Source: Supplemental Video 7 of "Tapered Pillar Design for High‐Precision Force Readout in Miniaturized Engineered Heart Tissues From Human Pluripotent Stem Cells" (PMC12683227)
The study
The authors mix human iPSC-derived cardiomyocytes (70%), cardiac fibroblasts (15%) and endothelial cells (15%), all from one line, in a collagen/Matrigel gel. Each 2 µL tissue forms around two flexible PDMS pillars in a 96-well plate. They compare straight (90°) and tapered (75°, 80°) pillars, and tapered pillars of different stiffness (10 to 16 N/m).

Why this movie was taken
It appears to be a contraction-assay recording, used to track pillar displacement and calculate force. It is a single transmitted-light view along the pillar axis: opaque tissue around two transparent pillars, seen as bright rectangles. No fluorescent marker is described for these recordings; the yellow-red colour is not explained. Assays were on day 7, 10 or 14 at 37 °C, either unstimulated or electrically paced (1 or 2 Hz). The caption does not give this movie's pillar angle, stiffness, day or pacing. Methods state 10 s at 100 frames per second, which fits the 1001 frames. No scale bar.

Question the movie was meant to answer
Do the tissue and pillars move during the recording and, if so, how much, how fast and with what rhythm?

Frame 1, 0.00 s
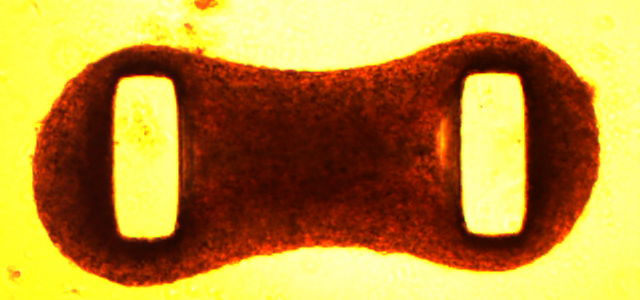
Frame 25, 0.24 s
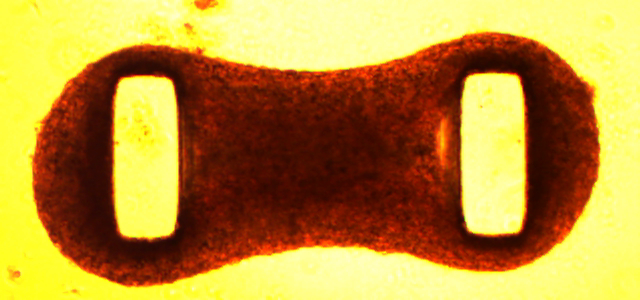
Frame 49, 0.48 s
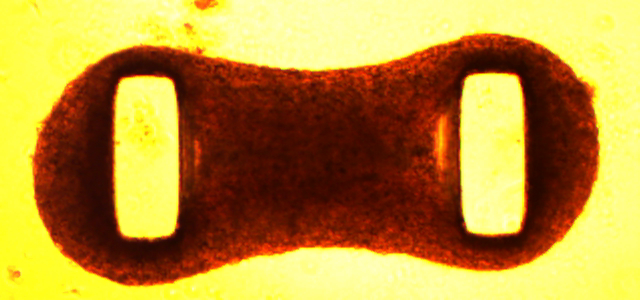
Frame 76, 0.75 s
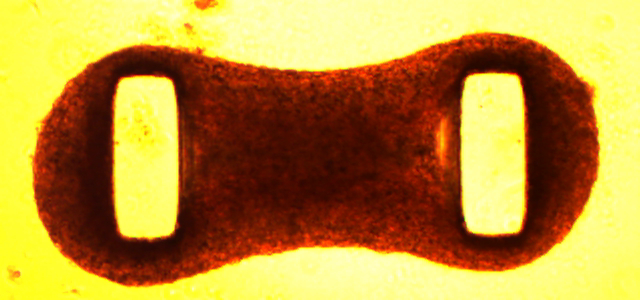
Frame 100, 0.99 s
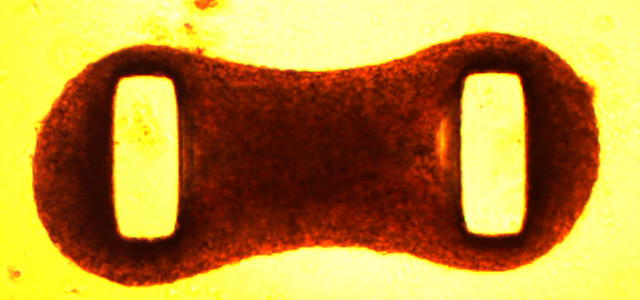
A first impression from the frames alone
Brief sideways jerk precedes pillar bending and reverses while tension is still rising. The notes record that the middle moves across the long axis within about 0.05 s of each onset, before much pillar bending, and is almost back in line near peak shortening. Simple straightening of a bowed strip should persist while tension is high, so an early, reversing movement is better explained by one flank tightening before the other. If the tissue is field-paced, the flank facing one electrode may fire first; uneven cardiomyocyte density or slow conduction across the width are alternatives. Dish debris stays still, which argues against stage movement. Only about 334 frames are distinct, so the jerk spans perhaps two independent samples and its timing is coarse.

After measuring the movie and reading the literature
Heart strips bow sideways before they shorten
At the start of every filmed beat the middle of this lab-grown heart strip bows sideways by about one pixel and is back in line by the time the strip is shortest; two of five other strips do the same, one briefly bows the opposite way and two do not, and the cause is untested.

What cannot be settled comes first: dye imaging, polarity reversal and spontaneous beats are missing, and two indirect tests of which flank leads disagree.

The movement itself is real. A heart-muscle strip between two pillars should mainly shorten. In Video 7 its waist first moves sideways by 1.07±0.02 px in 10 of 10 beats, peaks when the pillars have made 30% of their travel, and its centreline is back (-0.02±0.04 px) at peak shortening. Texture tracking agrees. Two corrections: kept frames are not duplicates, and the middle texture does not fully return; the centreline does, because the upper edge reverses as the strip widens.

It recurs in 2 of 5 other movies (Videos 8 and 3), is reversed and smaller in 1 (Video 5), and absent in 2 (Videos 4 and 6). All six beat at 1.001 Hz, so pacing is inferred and no spontaneous control exists.

Why does it happen? The main strip has no appreciable resting bow and the movement cancels as load rises, so straightening fits poorly there. Rate-dependent drag fits much of the trace, but relaxation is equally fast and swings back far less. Unequal flank tension remains best, at about 55%.

Which flank? Local shortening says the upper one leads in Videos 7, 8 and 3, but it says the same in Video 5, which bows the other way, and bending itself creates such differences. Pillar tilt, with a rotation control, says the reverse: the pillar end on the side of the bow is pulled in first in 4 of 4 movies with a transient, with no early reversal in the 2 without. That would mean the strip is drawn toward the leading flank. Repeating it wall by wall upheld this fully in Video 5, mostly in Videos 8 and 7, and not in Video 3. The tilts are a few hundredths of a pixel and the test was post hoc. I treat it as a lead.

The electrode-facing-flank idea is weak: pulses are bipolar and 10 ms long, direction varies among tissues, and field-paced heart tissue elsewhere showed an instantaneous calcium signal throughout.

The source paper tracks pillars only; its text as read, Figures 1 to 6 and Supplementary Figures 2 and 3 show no sideways motion. The nearest work, on 670 similar tissues, already names lateral deformation as the second displacement mode. What may be new is the early, self-cancelling onset bow, counted in 3 of 6 tissues: a new case of a known kind.

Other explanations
1. Electrode-facing flank fires first (first reader's specific cause): about 8%. For: 1.001 Hz in 6 of 6 movies fits pacing; 3 of 6 bow the same way. Against: pulses are bipolar and 10 ms long, 1 of 6 reversed, 2 of 6 none, electrode orientation unstated. Untested.
2. Straightening of a bowed or skewed strip: about 10%. Against: bow -0.22 px, shift gone at peak. For: the main strip is skewed (centreline 164 to 153 px), and Video 6 (bow -2.08 px, sustained downward shift) fits straightening.
3. Rate-dependent drag: about 12%. For: regression on shortening and its rate gives R2 0.68 in main, mainly the rate term; 0.77 in Video 8, 0.86 in Video 3. Against: relaxation is as fast (-0.197 v +0.17 px per 20 ms) but swings only -0.18 to -0.33 px back, and the bow peaks before the rate does (20 v 40 ms).
4. Out-of-plane lift or roll in projection: about 10%. One view cannot exclude it, and apparent pillar-wall tilts that differ between inner and outer walls leave room for it.
5. Stage motion or tracking artefact: under 2%. Pillars move sideways about 0.1 px at most and two trackers agree. Against this: the debris box moved up to 0.4 px, though with pillar rather than jerk timing, so the first reader's 'debris stays still' was not confirmed.
Remaining about 3%: unlisted.

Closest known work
Nearest: PMC13492994 (opened, passages read). 670 iPSC cardiac microbundles; the second principal component of displacement is 'principally governed by lateral deformation', and asynchrony is scored. Same: lateral motion between pillars is a common mode. Left as new: a bow that comes before most pillar travel and cancels by peak, with its size and timing in 3 of 6 tissues; not seen in the passages read, which is not proof of absence.
PMC10965069 MicroBundleCompute (opened, passages): strain peaks at different frames in different subdomains. Differs: no onset bow in the passages read.
PMC8828044 (opened, passages): end-paced heart tissue has an end-to-end calcium wave; field pacing gives an instantaneous signal throughout. Differs: along the length, not across it; it counts against a large electrical delay across width.
PMC11825004 ForceTracker (opened, passages): pillar tracking on this platform; no strip bending in the passages read.

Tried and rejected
Duplicate frames: none at kept spacing. Stage motion: pillars nearly still sideways. Bow straightening in main: no bow. Rate effect alone: relaxation swing too small, though R2 is 0.68-0.86 in the three movies. Lengthwise wave: pillars start within 7 ms in main (-15.4 v -8.9 ms). Flank strain delay as conduction time: rejected, because bending creates it, and it fails the sign in Video 5. Dense flow: too noisy for onset maps. Whole-pillar tilt agreed with the bow direction in 4 of 4; the wall-by-wall repeat only partly upheld it.

